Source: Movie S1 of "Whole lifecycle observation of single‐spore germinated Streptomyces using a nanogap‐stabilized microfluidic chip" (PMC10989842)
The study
The authors built a glass chip for growing and filming the filamentous bacterium Streptomyces from single spores. Liquid-filled microwells (280 pl) open through a narrow joint onto a channel that continuously supplies medium. Each microwell is surrounded by a 1.5 µm high nanogap leading to an air chamber, which gives a water–air interface at the nanogap edge.

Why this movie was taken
It is the basic on-chip recording of Streptomyces coelicolor (strain M145) in liquid minimal medium at 28°C, with no drug or mutation. It is unlabelled greyscale imaging on an inverted microscope; no fluorescent marker is described. There is a single view, after an opening title card. By the chip design, the bright-outlined compartment with a neck at the top should be the microwell, but nothing in the frame is labelled. Pictures were taken every hour, and a clock in hours is printed at lower left (59 hour in the last usable frame). No scale bar is visible in the frames supplied.

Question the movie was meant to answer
How does S. coelicolor starting from a single spore develop over time in this chip, where does it grow, and when do changes occur?

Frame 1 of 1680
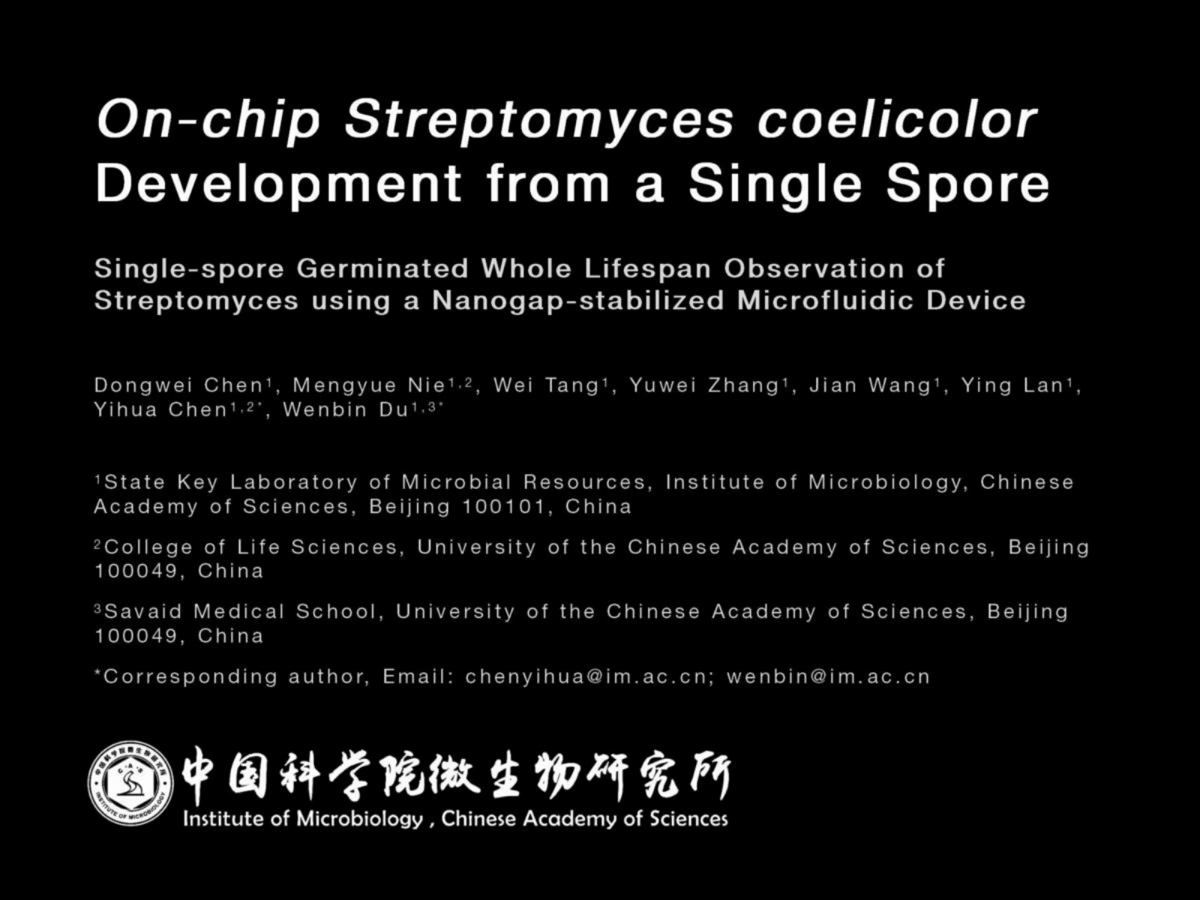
The system is *Streptomyces coelicolor* M145, a bacterium that lives as a branching filament and starts here from one dormant spore. In other work, a spore given water and nutrients swells, restarts metabolism and pushes out one or more germ tubes. The protein DivIVA gathers at each hyphal tip and directs new cell wall there, so hyphae lengthen only at their ends. New tips arise along the side walls as branches, and sparse cross-walls leave long compartments with many chromosomes. Because the number of tips rises with branching, the mycelium can grow roughly exponentially while nutrients last. On solid medium, starvation and signalling later drive hyphae into the air, where they divide into spores, and antibiotics are often made around that transition.

The chip keeps one lineage in a medium-fed microwell with a water–air interface at the nanogap edge. Hourly images can therefore test when the spore germinates, how fast its mycelium expands, and whether hyphae grow toward the fresh medium or the air side, with no drug or mutation.

The organism's state cannot be judged yet: this frame is a title card, which announces development from a single spore but shows no cell, so dormancy or germination remains to be seen.

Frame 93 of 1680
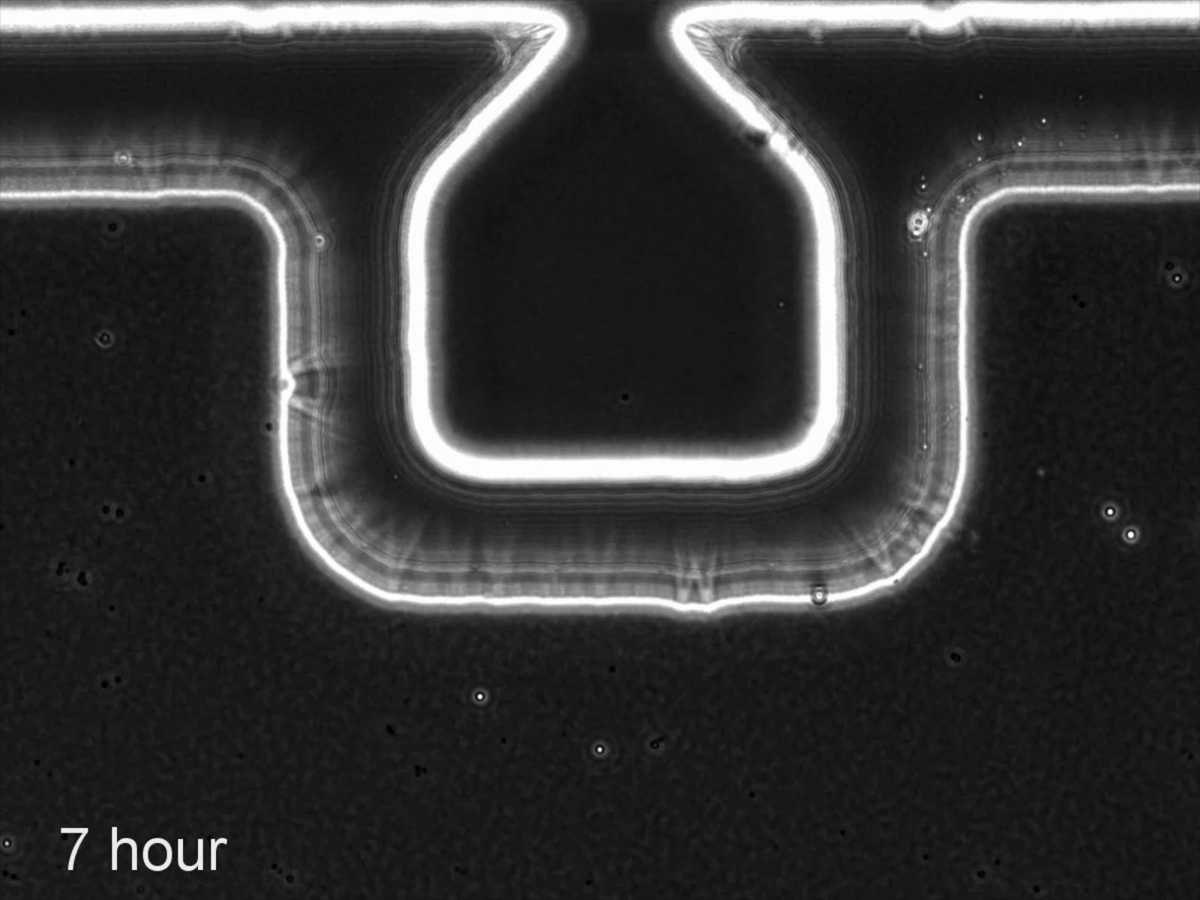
By 7 hours no hypha has emerged inside the microwell, so the spore has not visibly passed the swelling stage. The best candidate for it is the tiny bright-cored point a short way in from the side wall: it is compact, near the resolution limit, and has no germ tube. A larger, uniformly dark body near the closed end is less spore-like and could be debris or another spore. Dots outside the well are probably debris, so only outgrowth can settle which body is the founder.

In other work, germination passes through darkening, swelling and germ-tube emergence: spores take up water, lose refractility and use stored trehalose, and DivIVA then marks the growing tip (PMC5693915). A core that still looks bright would fit a spore early in this series, but focus changes such contrast too, so one image cannot stage it. In that work S. coelicolor germ tubes appear after about three hours. Seven hours without one suggests a slow start here, probably because in minimal medium the spore must make most of its own building blocks; a tube too short to resolve also remains possible.

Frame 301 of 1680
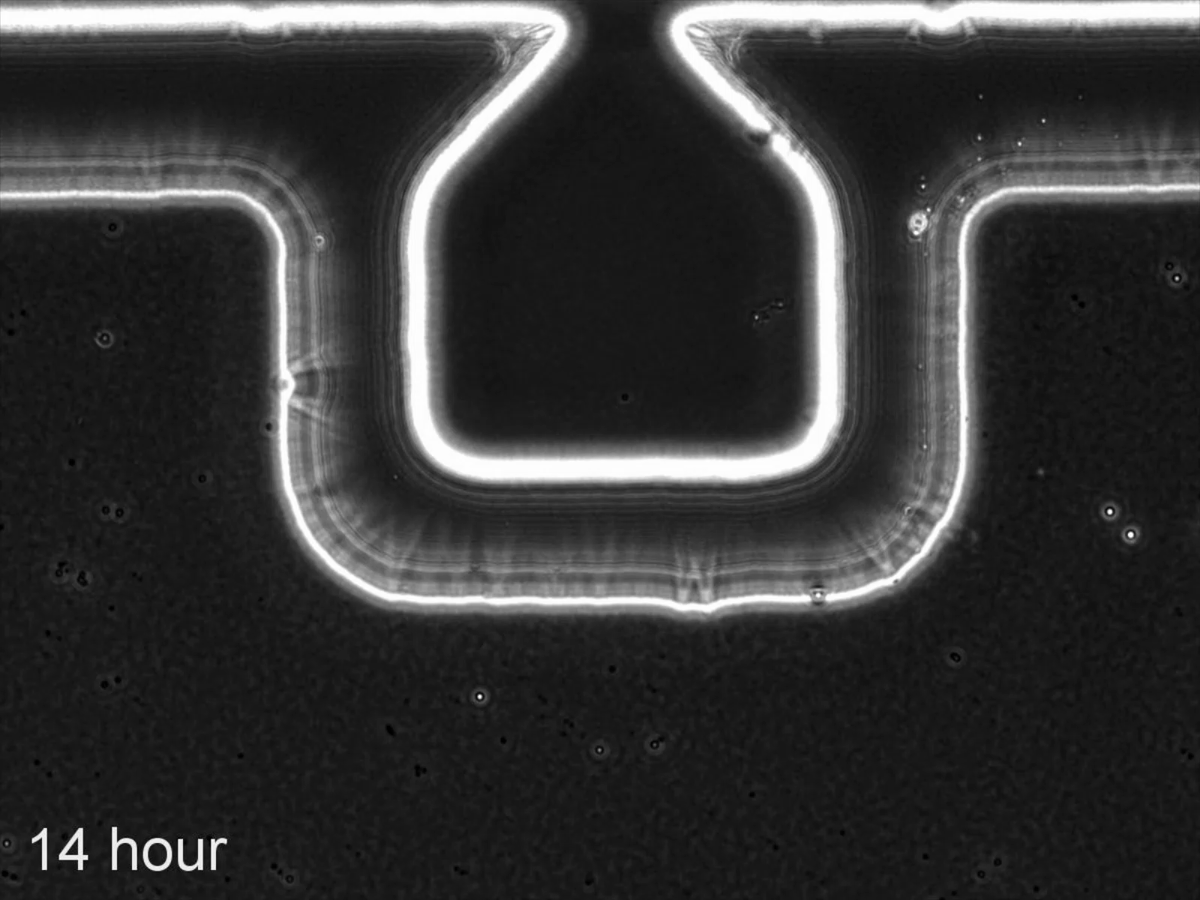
The spore has germinated: the point beside the side wall has pushed out a germ tube and, by 14 hours, begun to branch. The spore is still a point at 8 hours, carries a short stub at 9 and lengthens each hour to about 12, so outgrowth starts after a lag of eight to nine hours. The dark body near the closed end is unchanged and is probably debris or an ungerminated spore.

The tube grows from the spore's side facing the open well, obliquely away from the wall, while the spore stays in place at the other end. In other work, DivIVA at the germ-tube tip directs new wall synthesis while turgor pushes the soft wall outward, which would explain lengthening without obvious widening. From 12 to 14 hours the tube's far end, now a bright dot, stays where it is, and short new projections appear next to it. That tip has either paused while new tips start, or turned up or down out of the focal plane. One germling this small shows no preference for medium or air.

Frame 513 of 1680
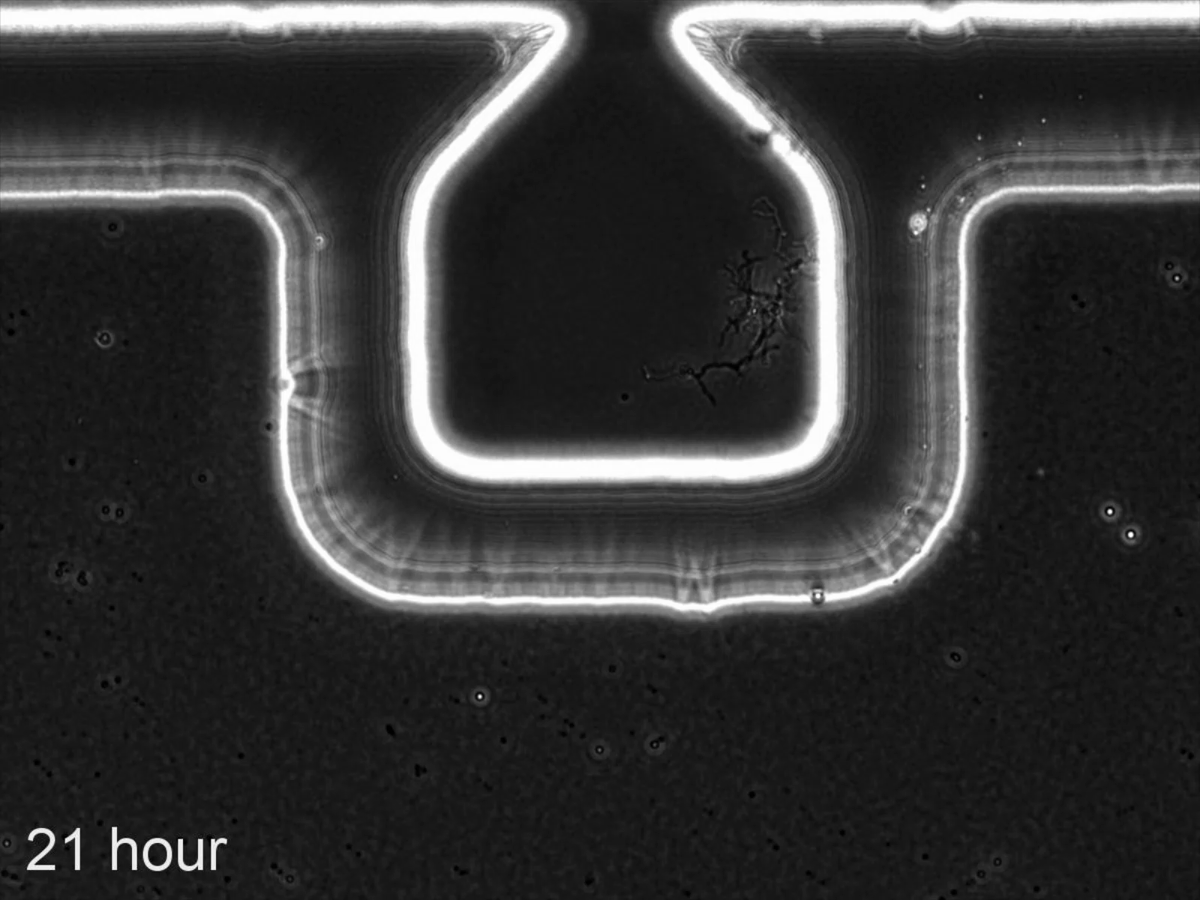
The single germling has become a young branched mycelium, as established hyphae keep lengthening and add new growing tips. By 15 to 16 hours hyphae extend from the founder both toward the neck and toward the closed end, and side branches then accumulate. By 21 hours the colony spans roughly six times the length of the 14-hour filament. The older core stays in place while the outer ends advance, and the hypha heading into the well now carries branches near its end, which fits tip growth.

In other work, small DivIVA clusters split from the tip's cluster, stay on the side wall and later start branches. That would let total length rise faster than any one tip can extend.

The two longest arms run in opposite directions, so there is no clear bias toward medium. Some hyphae have reached the side wall, but none visibly emerges in the nanogap. The dark body near the closed end remains unchanged, supporting one founder.

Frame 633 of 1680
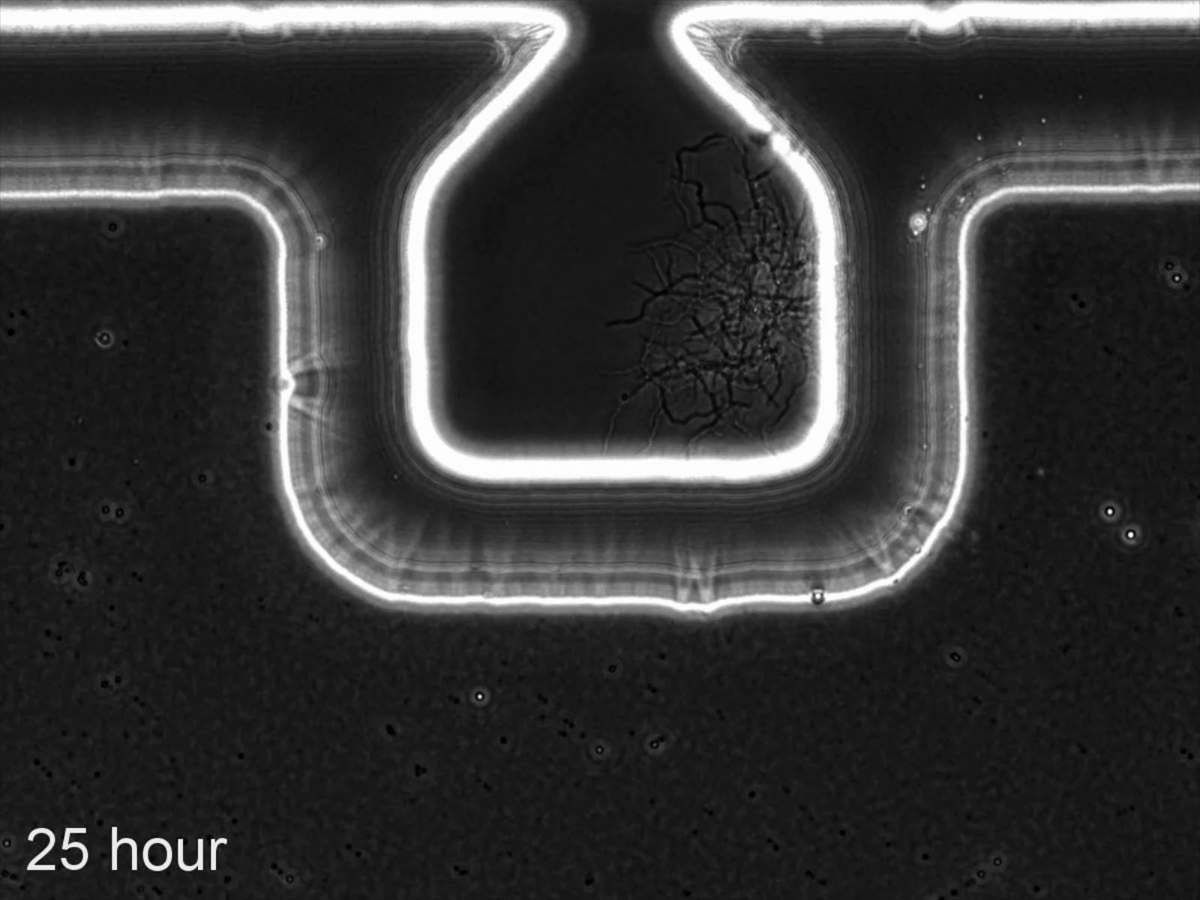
The mycelium is in rapid vegetative growth, with branching now adding length faster than the leading tips widen the colony. Between 21 and 25 hours the reach into the well from the side wall grows only modestly, yet the sparse skeleton becomes a crossing network with several times more hypha. New branches fill the spaces between older ones, as expected if each hypha keeps founding tips. Growth shows no sign of slowing, so the medium is probably still meeting demand.

The longest new extensions point both ways: hyphae reach the closed end by 24 to 25 hours, while a pair heads toward the neck and one has curved toward the side wall by 25 hours. This still argues against strong attraction to fresh medium. Fainter hyphae probably lie at another depth, so crossings need not be fusions.

Beside the densest part, slight roughness just outside the side wall at 25 hours might be the first tips entering the nanogap, but no hypha is resolved there yet.

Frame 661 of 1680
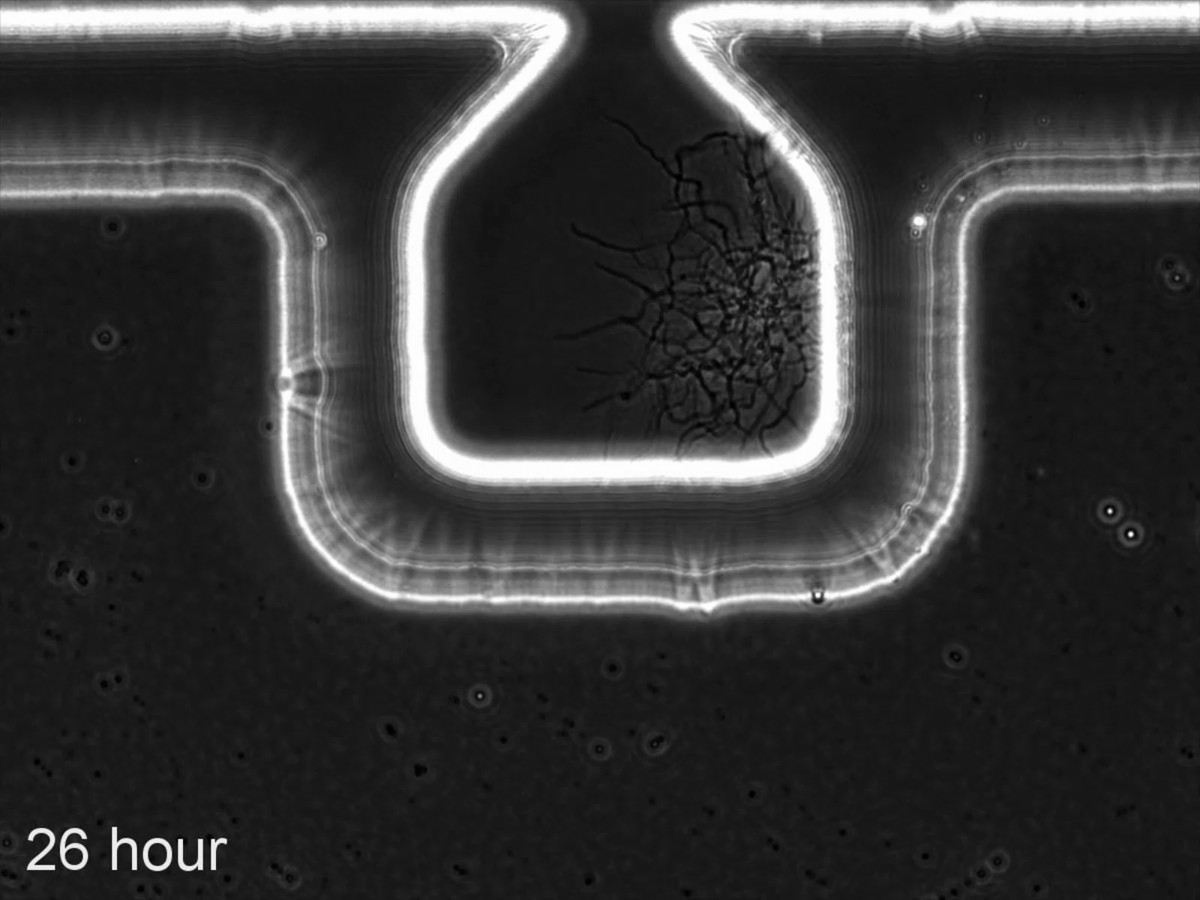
Leading hyphae are now exploring the open well while the interior keeps filling by branching. Within this hour several tips stand out from the colony margin as nearly straight, sparsely branched spokes, most gaining about an eighth to a sixth of the well's width. The fastest tip of the previous hour moved about as fast, so what changes is mainly how many tips push outward. The focus also shifts between these two images, so some hyphae may only have become clearer.

Such bare ends fit tip-first growth, with branches arising later on the older wall behind. In other work, vesicle-supplied fungi can sustain faster tips, but Streptomyces tips rely on DivIVA-directed wall synthesis, fed by the compartment behind them, so longer established hyphae probably help support this advance.

Spokes head across the well as well as toward the neck, so open space explains the direction at least as well as attraction to medium. The hyphae running past the dark body near the closed end reach it from the colony, so it need not have germinated. Roughness outside the side wall increases beside the dense core, more than at the opposite wall, making nanogap entry more plausible, but no hypha is resolved there.

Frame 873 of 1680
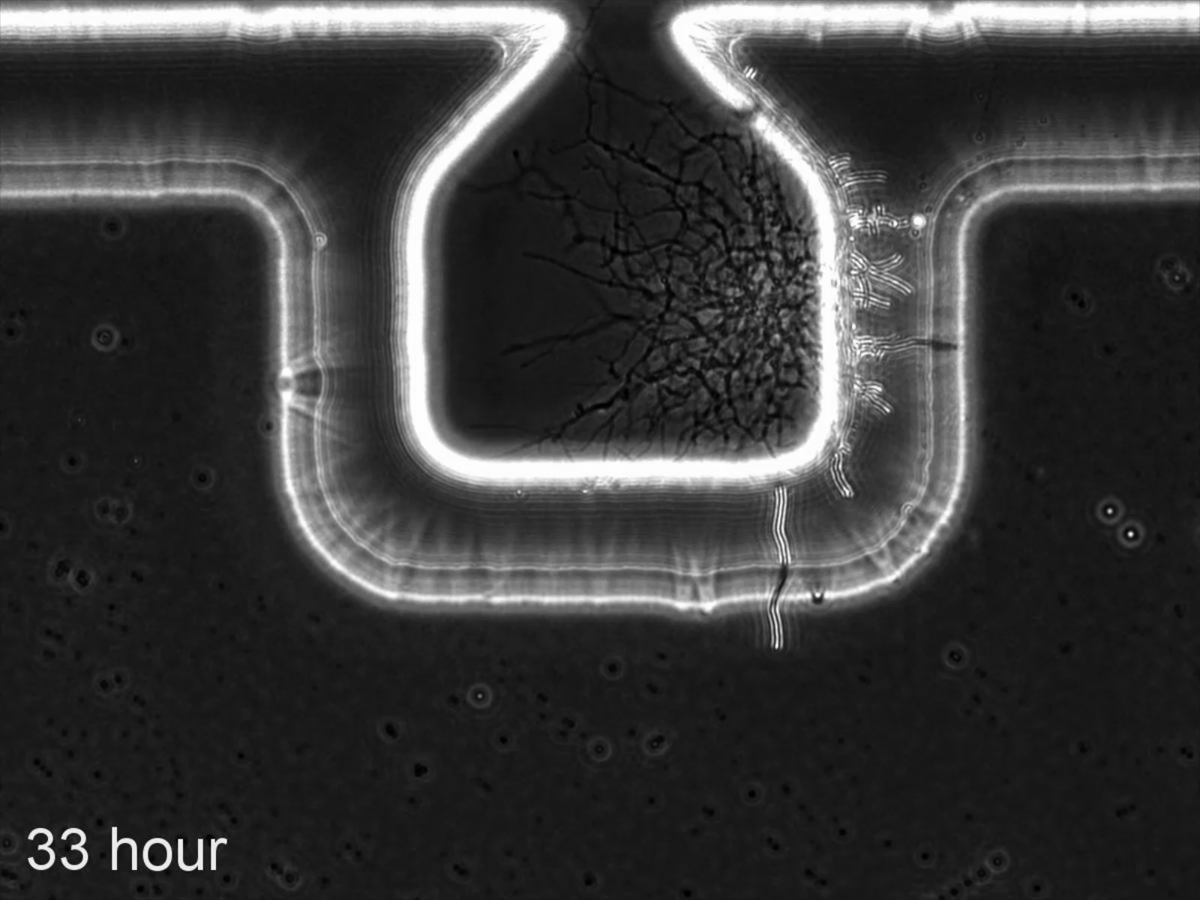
The mycelium has broken out of the liquid-filled well, supporting the reading that the earlier wall roughness was hyphae entering the gap. A nub shows beside the dense core at 27 hours and is a tuft by 28; more follow along that wall, and a hypha that starts to show at the closed end by 28 is clear at 29. Exits occur only where hyphae already lay at the wall, about ten hours after first contact at the side wall and about four at the closed end. Such delays suggest a barrier, perhaps the narrow gap or surface tension.

Contact alone may not be enough. One spoke crosses the well and reaches the sloping wall on the far side by about 30 hours, but stops there and nothing emerges behind it.

The closed-end hypha lengthens steadily and passes the outer boundary by 33 hours. Its bright double edges, unlike the dark hyphae in the well, probably reflect the thin gap, air or a water film around it. In other work, chaplins and SapB help hyphae cross the air-water interface (PMC7376255), but these could still be vegetative hyphae; no spore chains are visible.

Inside, branching thickens the network while most other spokes slow, though one reaches the neck.

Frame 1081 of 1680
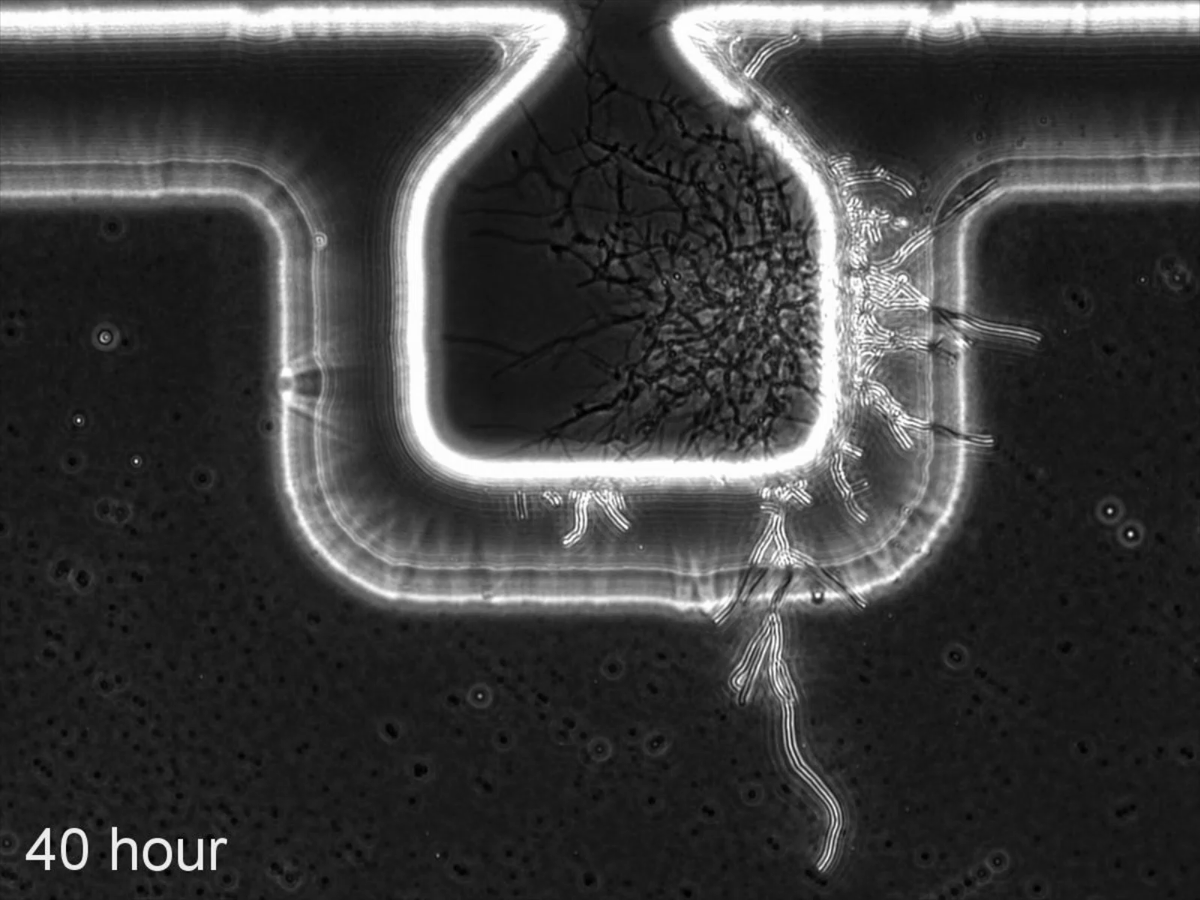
The mycelium is now building a second branching network outside the well. The closed-end hypha leads it, and its tip advances almost uniformly at roughly a twelfth of the well's width per hour, about 11 µm if this well matches the one in the authors' scaled companion movie. Branches appear well behind that tip, inside the gap by 36 hours and past the outer boundary by 38, then fan out by 40. Steady growth this far from the liquid suggests that medium-fed compartments supply the tip, although a water film along the hypha could contribute.

Several side-wall hyphae also cross the boundary between 36 and 40 hours, but one that touched it by 33 hours barely advances, so exit success varies between tips. A new tuft beyond the middle of the closed end appears where hyphae had reached the wall. At the opposite wall a second thin hypha arrives by 40 hours, yet nothing emerges there, so sparse contact is not enough within this time.

The authors' companion movie calls similar branched hyphae beyond the gap aerial, so branching does not exclude an aerial identity here; no spore chains are visible. Hyphae darken only while crossing the boundary, so contrast reflects local optics more than differentiation. Inside, the core thickens.

